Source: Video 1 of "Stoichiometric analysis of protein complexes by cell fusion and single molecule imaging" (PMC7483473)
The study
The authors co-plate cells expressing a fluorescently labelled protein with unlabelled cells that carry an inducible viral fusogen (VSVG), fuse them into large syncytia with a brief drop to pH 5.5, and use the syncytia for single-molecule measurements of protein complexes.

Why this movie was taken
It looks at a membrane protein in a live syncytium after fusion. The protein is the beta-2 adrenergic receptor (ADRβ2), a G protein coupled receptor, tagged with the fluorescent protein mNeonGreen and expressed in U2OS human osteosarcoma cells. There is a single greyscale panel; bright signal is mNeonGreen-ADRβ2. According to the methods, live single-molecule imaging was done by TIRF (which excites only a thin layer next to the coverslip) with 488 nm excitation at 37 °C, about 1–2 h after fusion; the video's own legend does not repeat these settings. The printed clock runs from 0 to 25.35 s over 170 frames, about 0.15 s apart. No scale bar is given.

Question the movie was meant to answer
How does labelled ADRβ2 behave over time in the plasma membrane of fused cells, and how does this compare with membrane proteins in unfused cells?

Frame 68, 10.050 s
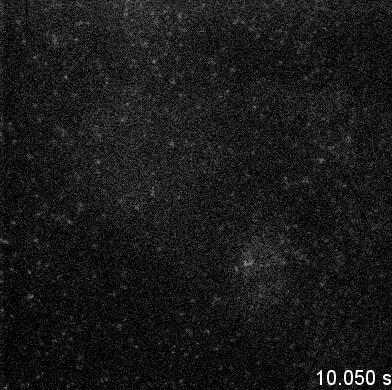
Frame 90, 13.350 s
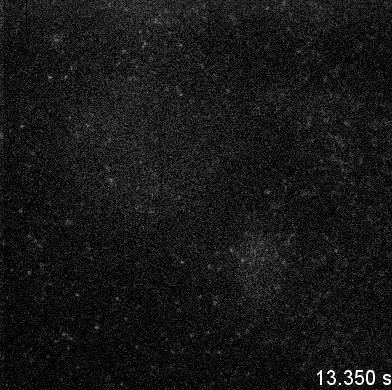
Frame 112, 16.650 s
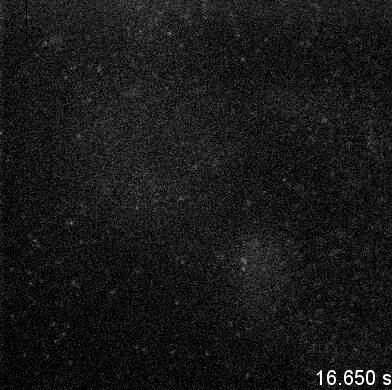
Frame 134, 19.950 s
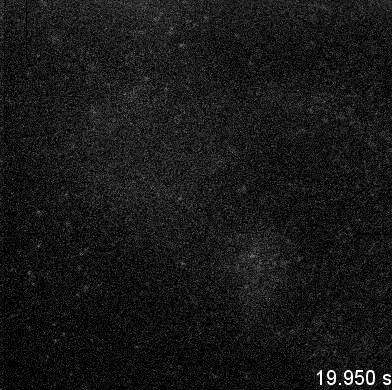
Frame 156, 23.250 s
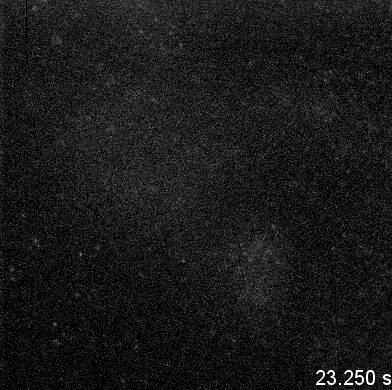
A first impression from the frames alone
Two membrane territories separate: compact fixed ADRβ2 spots on one side, softer reshuffling signal on the other. Seen: at the start the right flank is the dimmest part of the field and spots are densest left of centre. From about 10 s this partly inverts. The lower-left zone keeps a sparse set of sharp spots that recur at the same places. The right flank, and later the lower-right corner, keeps mottled, softer signal that differs between sampled frames. The notes treat moving and held receptors as one mixture and do not describe this regional split. Inference: the syncytium may have regions with different receptor mobility, for example adherent membrane with many anchors beside freer membrane, perhaps inherited from different parent cells. Unbleached mobile receptor could also enter from membrane outside the illuminated area. The simplest alternative is uneven illumination, with slower bleaching on the right and clearer detection of single spots on the left.

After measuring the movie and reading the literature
Slow bleaching at one edge mimics two territories
In one movie of one fused cell, the right edge keeps its receptor signal mainly because it bleaches far more slowly, probably from weaker laser light, although a patch there may also hold its receptors less firmly.

The first reader saw something real in the one movie available. Spot signal starts strongest left of centre and weakest on the right; after about 10 s this partly reverses. Without any detection threshold, signal decays at 0.15-0.22 /s in 9 of 12 image columns but at 0.114, 0.041 and 0.012 /s in the three at the right. Spots at the right edge are also dimmer and wider.

The claim of two separate territories does not hold as stated. Held detections per area are about equal at lower left and on the right flank, 7.0 and 7.5; the right mostly has more other signal around them. At the claimed frames, retention on the flank lies inside the range seen across left and middle. The lower-right corner is ordinary.

Slow bleaching explains most of the inversion. Estimated molecular brightness falls to about a fifth at the right edge, and bleaching falls with it. Simulated membrane with one receptor mixture everywhere, lit by that profile, decays slowly at the edge and shows more recurring spots at lower left in 6 of 6 runs. The dimming is measured; that weaker laser light causes it is inferred, because there is no flat-field image and membrane higher above the glass would look similar.

Three results go against light as the whole account. The same simulation yields far too few late right-hand detections, 10.8 against 37.3. A shallower profile based on held-spot amplitudes repairs those counts but gives decay that is too fast, and the recurrence split in only 1 of 6 runs. And in the first 5 s part of the flank retains less signal over 1.2 s than the lower left, 0.29 against 0.46; 0 of 12 uniform-mobility simulations show such a deficit, and matching the noise moves tracks the wrong way. A modest local mobility difference is therefore plausible. It was noticed after the fact, in one cell, and real membrane elsewhere in the field varies far more than the simulation does.

The other two movies cannot test it. The paper reports mixed mobility and uneven concentration, but no regional map in the text and figures opened. Edge bleaching under Gaussian TIRF is documented, as is spatially varying receptor mobility under flat light.

Verdict: mostly an illumination or optical-height effect, with an unexplained residue that a flat-field and repeat fields would settle.

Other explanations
1. Real regional mobility difference, in addition to light: about 45%; as main cause of the inversion, about 10%. For: 0 of 12 uniform simulations reach the early flank deficit; adding noise to lower-left data raises slow fraction (0.31 to 0.48) while the real flank is 0.17, so poor signal is not the reason. Against: found after looking, one movie, only part of the flank; real left/mid windows spread 0.31-0.58 early, far more than the simulated SD of 0.02-0.03, so the simulation is too uniform a null; at the claimed frames the flank is within the left/mid range; late slow fractions overlap (0.27 against 0.30).
2. Entry of unbleached receptor from outside the lit area: 10% as main cause. For: excess late detections on the right over the steep-profile simulation. Against: the paper's fastest D, 0.23 um2/s, and bleaching at 0.18 /s give a reach near 1.1 um (11 px at an inferred 100 nm/px), while the slow zone is about 100 px wide. Reach grows where bleaching is slow, so some edge entry remains possible. Simulations included unlit margins.
3. Membrane higher above the glass or focus tilt: about 30% as a contributor. It predicts dimmer, wider, slower-bleaching and perhaps freer spots, all seen in part; not separable here from beam fall-off.
4. Higher receptor density on the right: cumulant density is 2-4 times higher there early, which could supply the missing detections; the estimate is sensitive to the brightness value.
5. Display or tracking artefact alone: 5%. Clipping is present, but threshold-free measures also show the gradient.

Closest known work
Nearest for the artefact: PMC6426843 (opened, passages). Gaussian TIRF light falls nearly threefold towards the field edge and causes missed spots and position-dependent photobleaching and bright times. Same effect; differs in using DNA origami, not live receptors.
Nearest for the residual: PMC11236984 (opened, passages). With flat-top light, receptor mobility and confinement differ between places in the membrane and correlate with actin; it also attributes extra bleaching under Gaussian light to local non-linear photobleaching. Differs in receptor (TpoR), HeLa cells and no fusion.
PMC7652837 (opened, passages): receptors diffuse faster in apical than adherent basal macrophage membrane. PMC7060040 (abstract only): nanoscale KRas mobility domains in U2OS.
Left as new: only the possibility of a regional mobility difference inside a fused cell, which is unproven. One search on membrane mixing after fusion gave no match; that is not proof of absence.

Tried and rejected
Raw track D and slow fraction as main measure: noise alone moves it. Single-step bleach sizes: smaller on the right (389±182 against 861±54 early) but few and threshold-biased. Held-spot amplitude as light map: fails the decay rates in simulation, though it fits detection counts better than the cumulant map; neither is fully right. Fixed camera pattern: pixel-scale covariance about 1 against noise variance 120-175, and it would bias the dim right towards held, opposite to the early result. Adding 15% bleach-resistant receptors did not repair the right-side shortfall. The single-seed recurrence values from a check (0.35 against 0.13) are superseded by the six-seed means in a check.

